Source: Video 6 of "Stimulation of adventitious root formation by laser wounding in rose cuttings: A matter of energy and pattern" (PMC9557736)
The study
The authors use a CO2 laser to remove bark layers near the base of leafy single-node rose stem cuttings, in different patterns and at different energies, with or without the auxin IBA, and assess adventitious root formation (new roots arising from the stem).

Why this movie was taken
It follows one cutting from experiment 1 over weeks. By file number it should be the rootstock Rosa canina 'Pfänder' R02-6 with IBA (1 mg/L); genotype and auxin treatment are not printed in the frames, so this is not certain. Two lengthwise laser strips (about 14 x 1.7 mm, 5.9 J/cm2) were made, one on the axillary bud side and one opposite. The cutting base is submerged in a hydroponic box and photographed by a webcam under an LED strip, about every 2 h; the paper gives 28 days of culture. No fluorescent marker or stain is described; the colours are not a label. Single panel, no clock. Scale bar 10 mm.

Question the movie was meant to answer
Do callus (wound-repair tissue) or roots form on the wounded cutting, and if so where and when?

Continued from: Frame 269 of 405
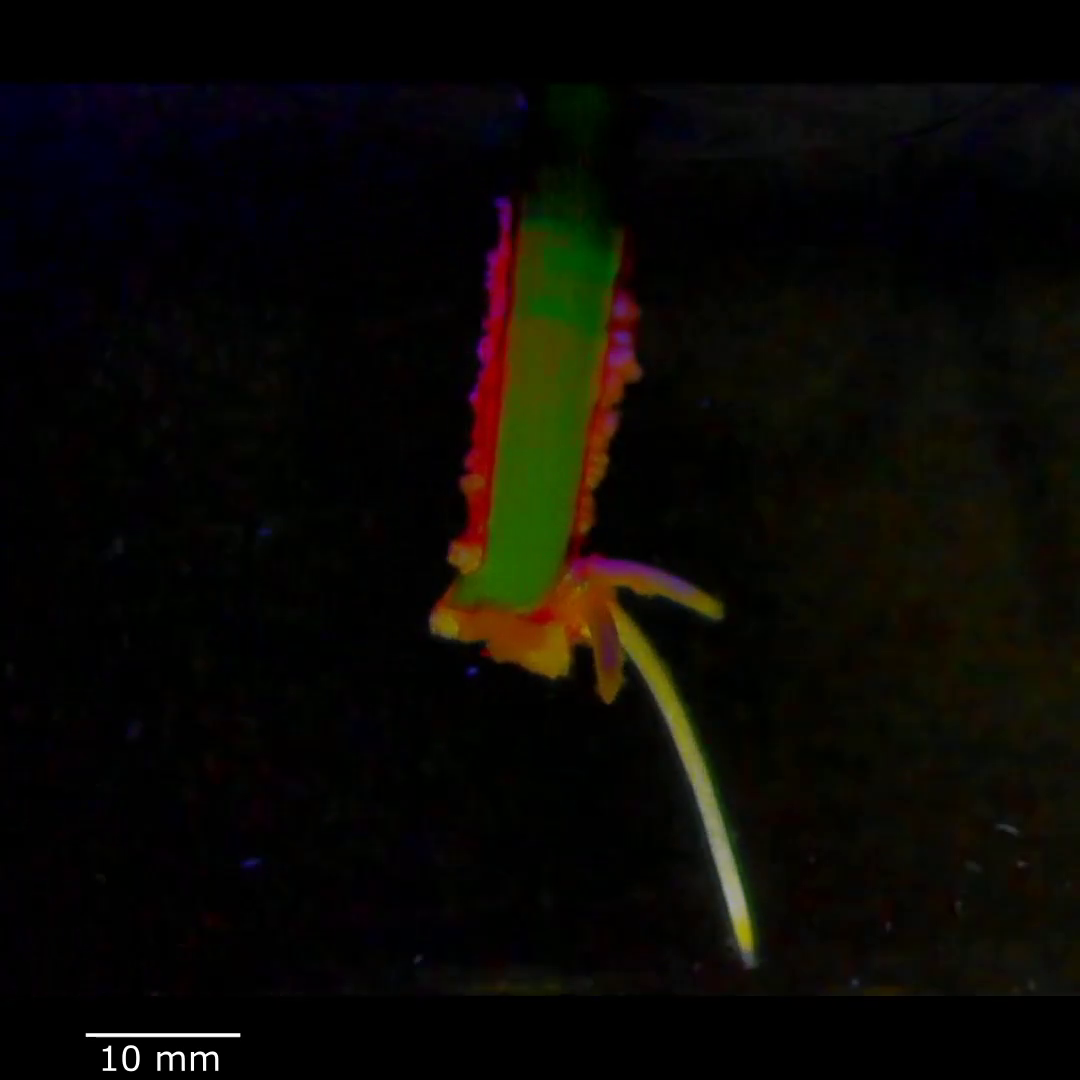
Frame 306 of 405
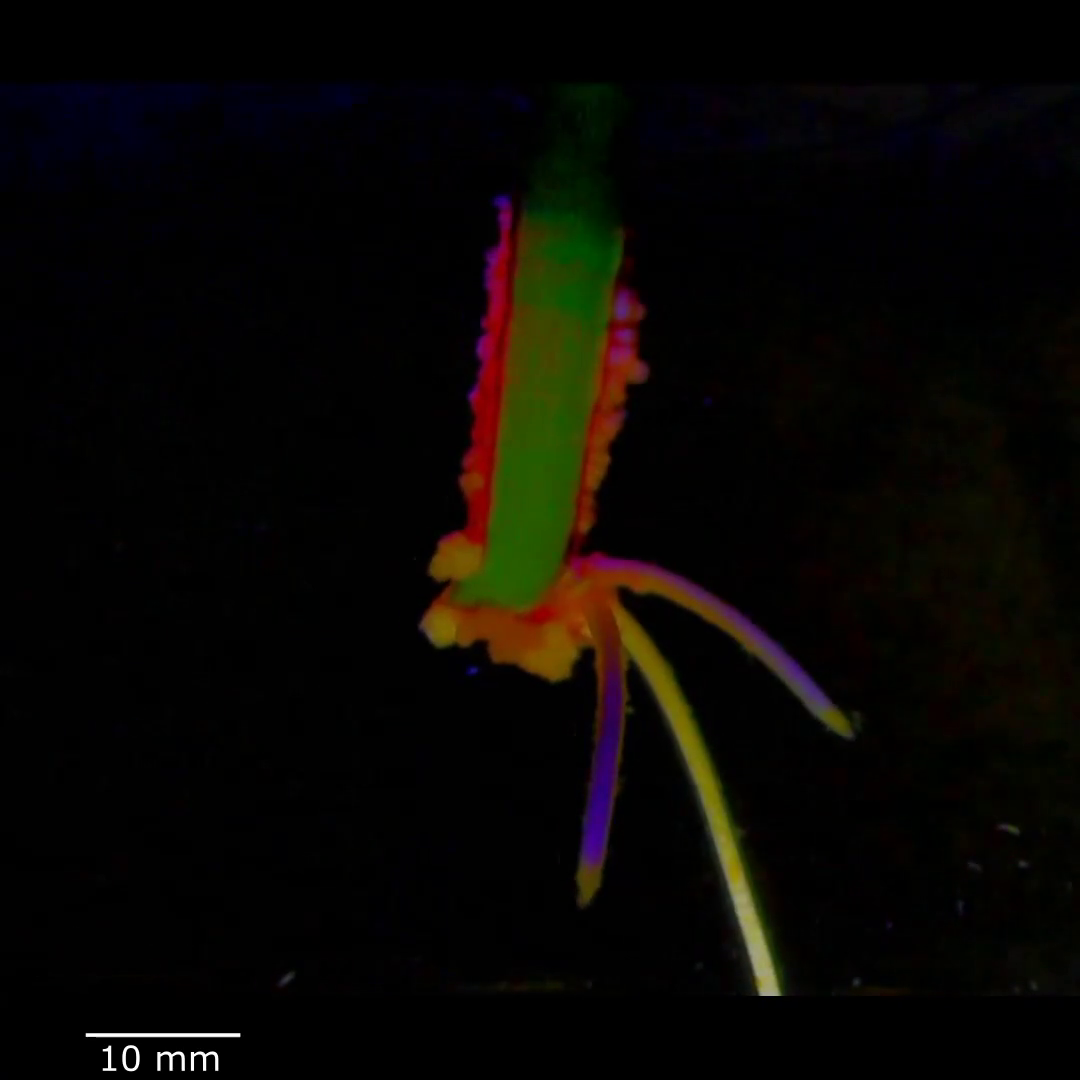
The cutting is now extending an established root system, with no fourth root emerging over not quite two days by photograph count. The second root lengthens from about 9 to 21 mm and bends progressively downward, while the third grows from about 6 to 20 mm, nearly vertical, so both average 7–8 mm per day. Both keep a distinct, dense tip as the shaft behind lengthens, as expected from apical division and elongation. Both slow late in the interval, the second more clearly; competition for sugars is possible, but growth toward or away from the camera could look similar. The first root's tip leaves view early, so its rate is unknown.

Wisps at the second root's tip may be mucilage or shed cap cells. The first root's older part looks less pale, but the whole scene also darkens, so this is not secure evidence of tissue maturation.

Across the base, the lowest nodule of the opposite strip swells from about 2 to 3 mm, so wound tissue is still growing there. Its lumpy form favours callus, though a hidden primordium is possible.

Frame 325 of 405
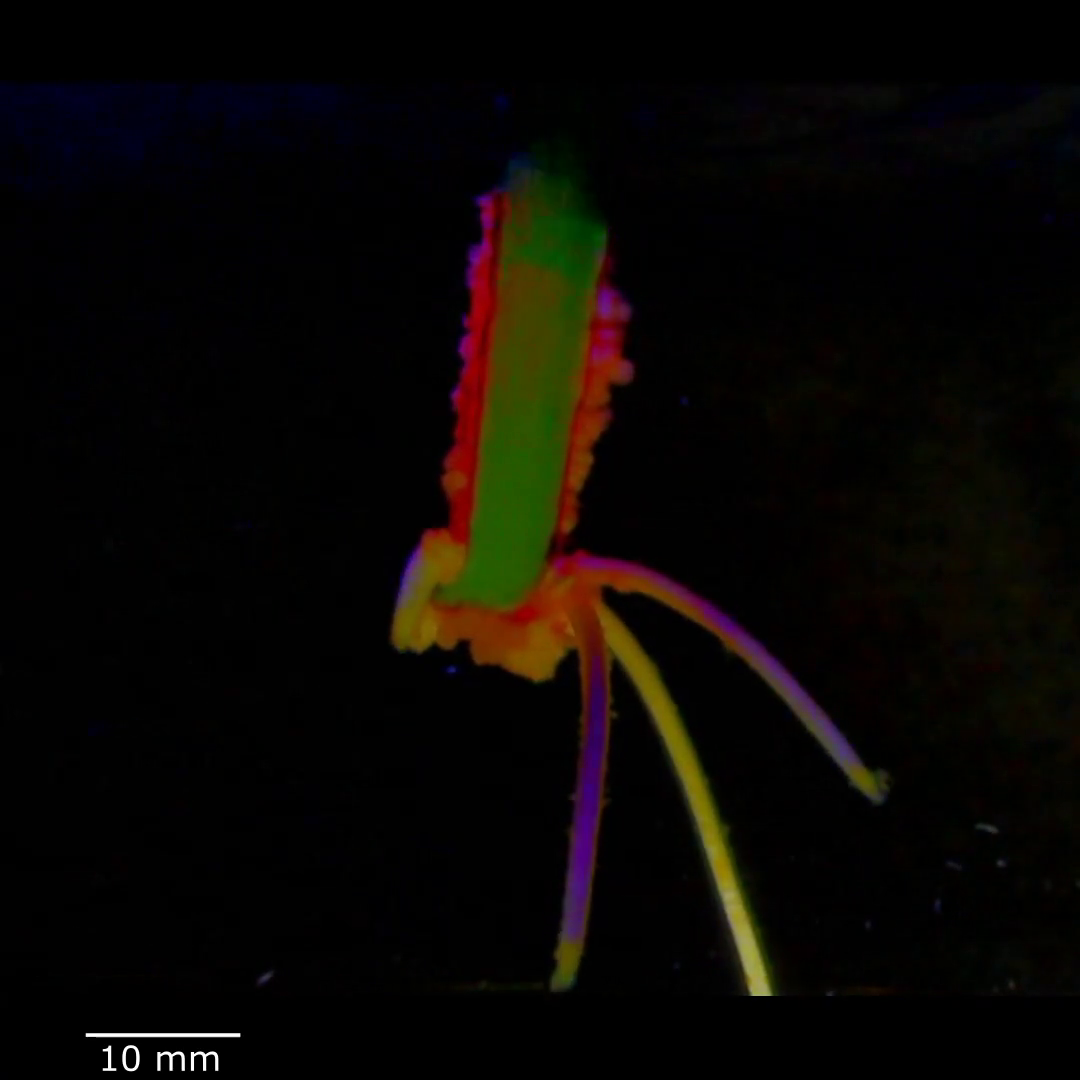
The cutting is now making what is very probably a fourth adventitious root, and the first on the opposite flank. The swelling nodule at the lower end of that laser strip did hide a primordium. It stays lumpy at first, then extends downward, its end advancing about 4–5 mm across the callus corner in a little less than a day by photograph count. The smooth, narrow shaft with a denser tip fits a root better than callus. Its origin just above the basal callus favours a contribution from the laser margin, but the cut is still close enough to supply auxin or competent cells.

The second and third roots each gain about 5 mm. The third slows to about half its pace after roughly the first ten hours, perhaps through sugar competition or growth out of the image plane. The second speeds up later, so its earlier slowing was not lasting, and general sugar shortage looks less likely. The nodules higher on the first roots' side thicken by 0.2–0.3 mm, so strip callus is still growing there.

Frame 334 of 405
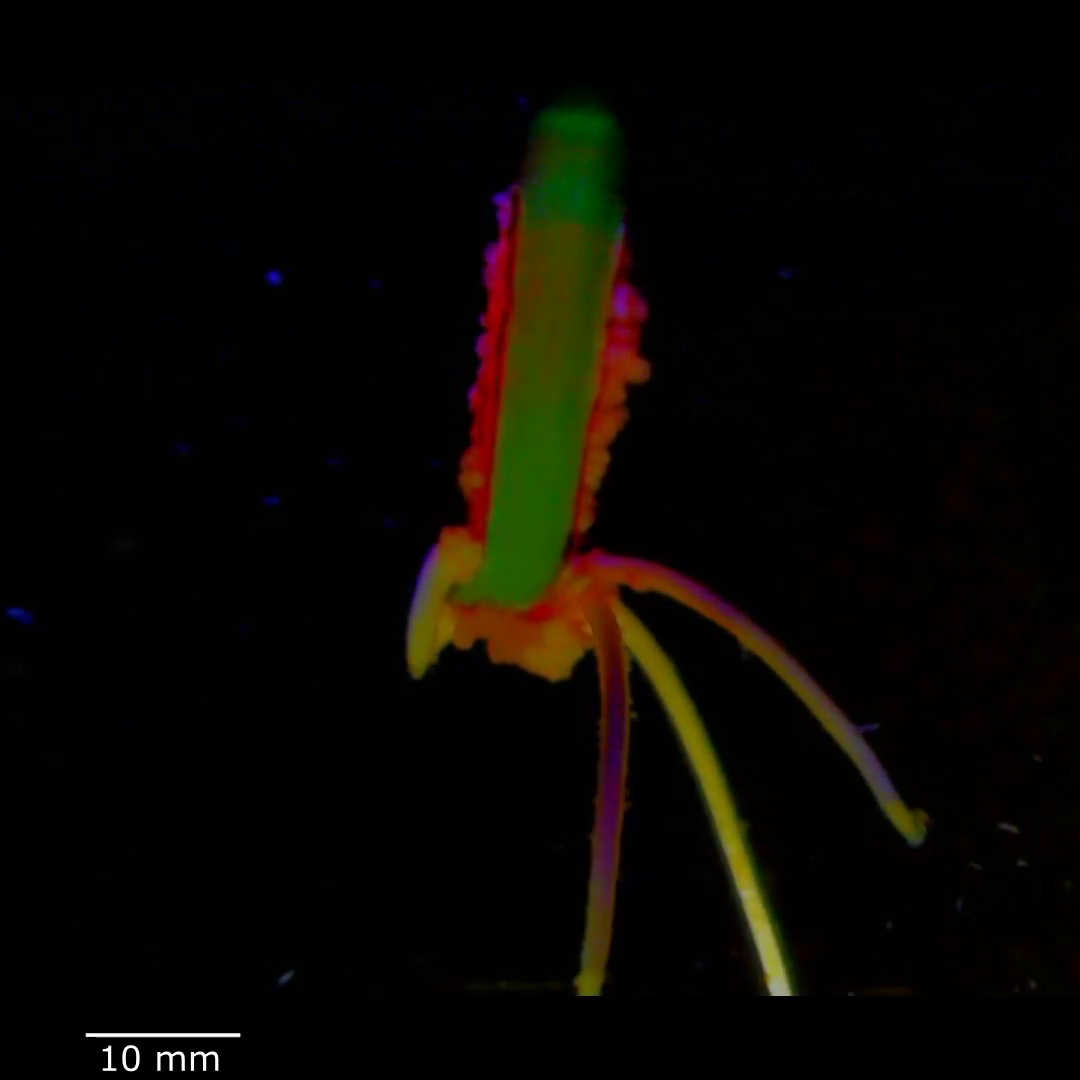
The cutting's fourth outgrowth is now confirmed as an adventitious root on the flank opposite the first three. Over roughly twelve hours by photograph count, its tapered end gains nearly 2 mm and pushes clear of the callus, while the shaft keeps its width. Callus would be expected to broaden into lobes. This fits an active apical meristem with cell elongation just behind it, and its downward course fits gravitropism.

The second root gains about 3 mm, still carrying probable mucilage or shed cap cells at its tip. The third root's tip reaches the edge of view early on, so its rate can no longer be followed.

The second and third roots' shafts darken when the lighting changes, so the shift is not evidence of ageing tissue. A fine spike beside the second root appears then too, so it is not secure evidence of a lateral root. The basal callus and higher strip nodules barely change, suggesting that visible growth is now concentrated in root tips.

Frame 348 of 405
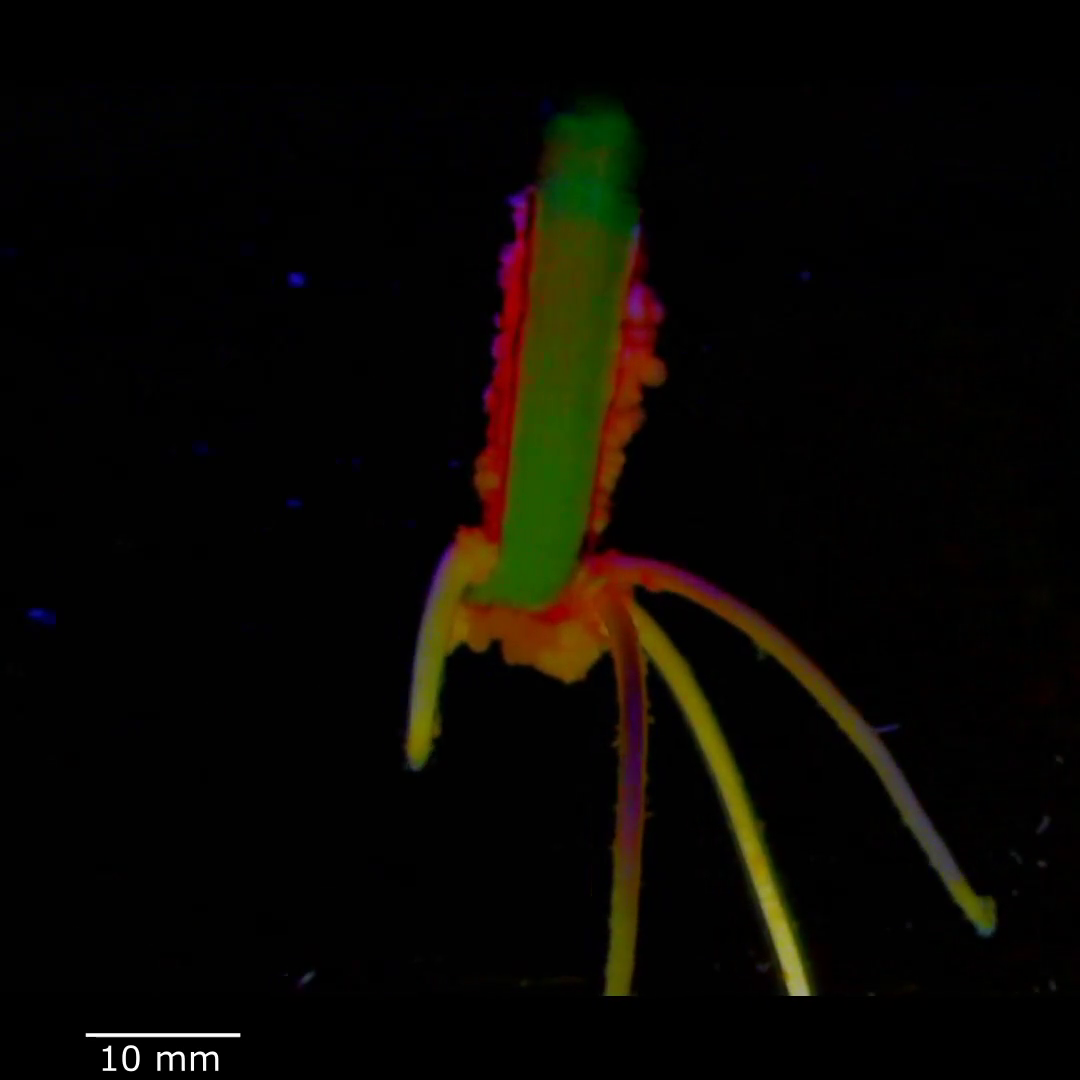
The cutting is now investing visibly in elongation of roots on both flanks. The fourth root gains about 6 mm in roughly sixteen hours by photograph count, near 9 mm per day and about twice its pace just after breaking clear of the callus. It speeds up from about 0.5 to 0.85 mm per photograph. Its meristem and elongation zone have probably reached full working size, perhaps helped by vascular links to the stem's phloem, which cannot be seen here. Its shaft keeps an even width, and its tip gathers an uneven coating, probably mucilage or shed cap cells, as on the second root.

The second root gains nearly 7 mm at a slightly rising rate, and its newest part points more steeply down, consistent with continuing gravitropism. Both roots grow well together, which argues against strong sugar limitation.

The spike beside the second root does not lengthen, further weakening the case for a lateral root. The basal callus and strip nodules barely change, and no fifth root emerges.

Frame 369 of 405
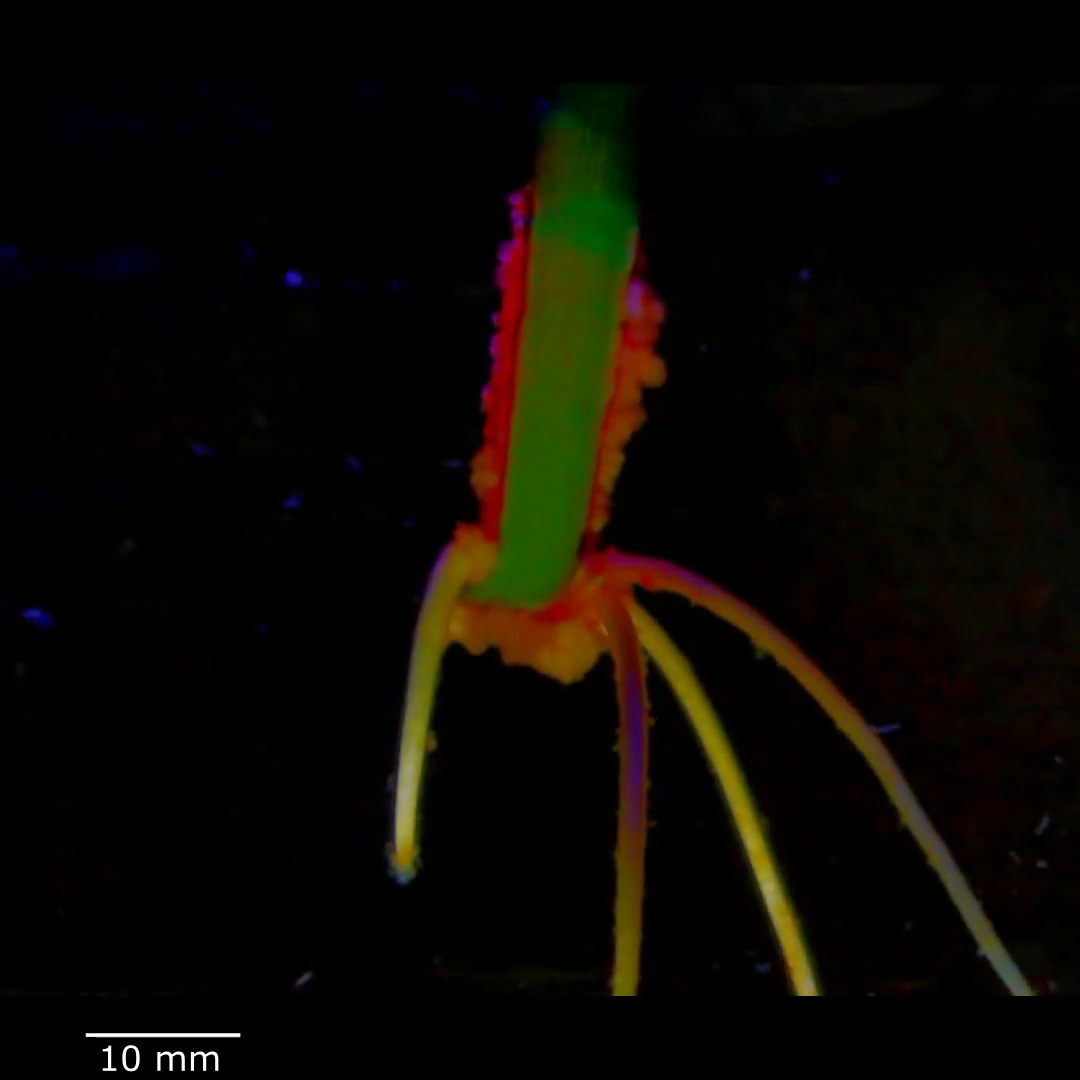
The cutting is still elongating roots on both flanks, and the fourth root now shows directly where that growth happens. Its tip advances about 7 mm in a little less than a day by photograph count, near 8 mm per day and at a fairly even pace. A small clump on its inner side, probably shed cap cells or mucilage, starts 2–3 mm behind the tip, is carried about 1 mm downward, then stops as the tip moves on to about 9 mm beyond it. This fits elongation confined to the last few millimetres, behind the meristem, with older cells no longer lengthening.

The second root gains at least 4 mm before its tip leaves view. Neither root shows a lasting pause while it can be followed, so there is no sign here of a shared shortage of sugar or oxygen.

The basal callus and higher strip nodules barely change, and no fifth root emerges. Rooting therefore remains limited to the two corners where laser strip and basal cut nearly meet.

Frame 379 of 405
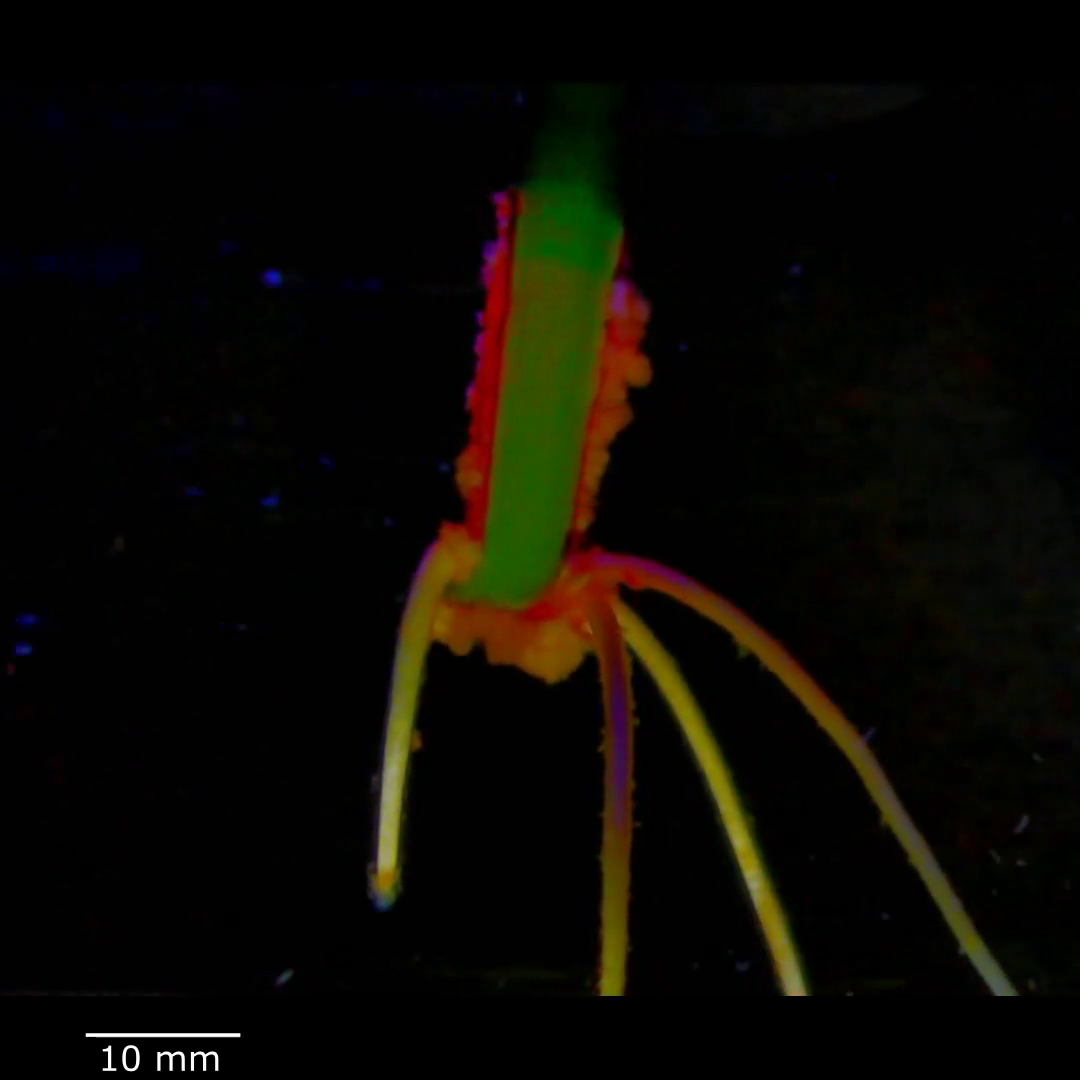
The cutting is still extending its root system, but the fourth root has slowed sharply. Its tip gains a little under 2 mm over roughly fourteen hours by photograph count. About half of that comes in the first step, together with a change of camera view, so a missing photograph could exaggerate the burst. After that the tip creeps forward by only 0.1–0.3 mm per photograph, about a quarter of its recent pace. This probably reflects less cell elongation behind the meristem, perhaps from cooler water, reduced sugar supply or aging of the tip; growth in depth could look similar.

The clump on the shaft stays put while the tip moves to nearly 11 mm beyond it, again placing growth near the apex. The tip keeps its ragged coating of probable mucilage and cap cells.

Short bumps along the third root persist without lengthening, so they are not secure lateral roots. The other root tips remain out of view. The basal callus and strip nodules show no clear growth, and no fifth root emerges.

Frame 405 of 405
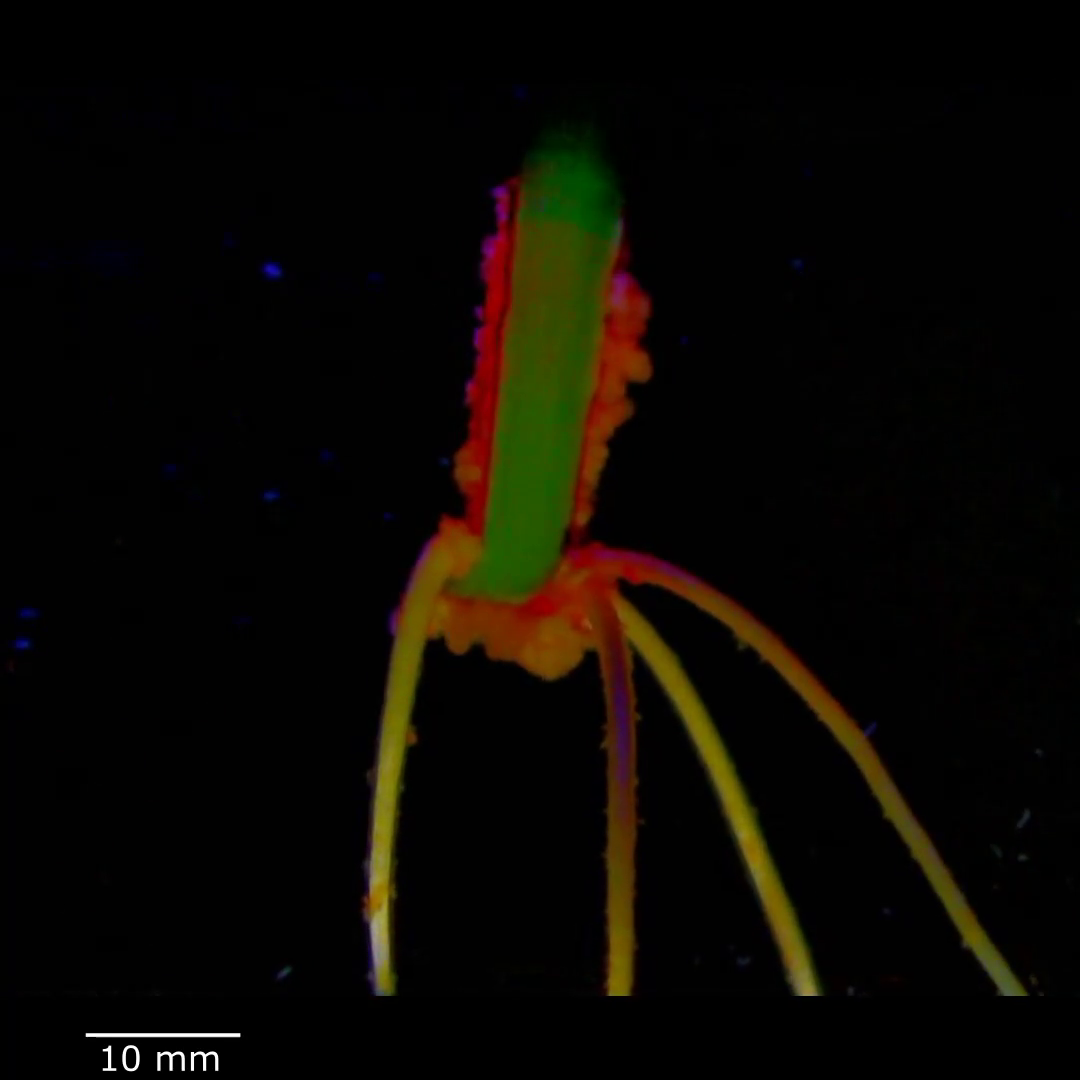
The cutting ends the movie still extending its roots: the fourth has recovered from its brief slowdown, gaining at least 5 mm at between 5 and 6 mm per day by photograph count before its tip leaves view. The slowing was therefore temporary, which makes an aging tip less likely.

Its ragged collar, probably shed cap cells or mucilage, moves down 1–2 mm and then stalls once the tip is about 3 mm ahead, ending at least 5–6 mm behind it. Like the earlier clump, it shows that cells stop lengthening a few millimetres behind the apex.

A small bump appears about midway through on the outer side of this root's upper shaft, beside the callus, and persists. It could be a callus nodule, a lateral root or a fifth root, but is too small to tell.

Callus at the base and along both strips barely changes. Callus has thus formed at all the wounds, but confirmed roots arise only where strip and basal cut nearly meet; one cutting cannot separate their effects.

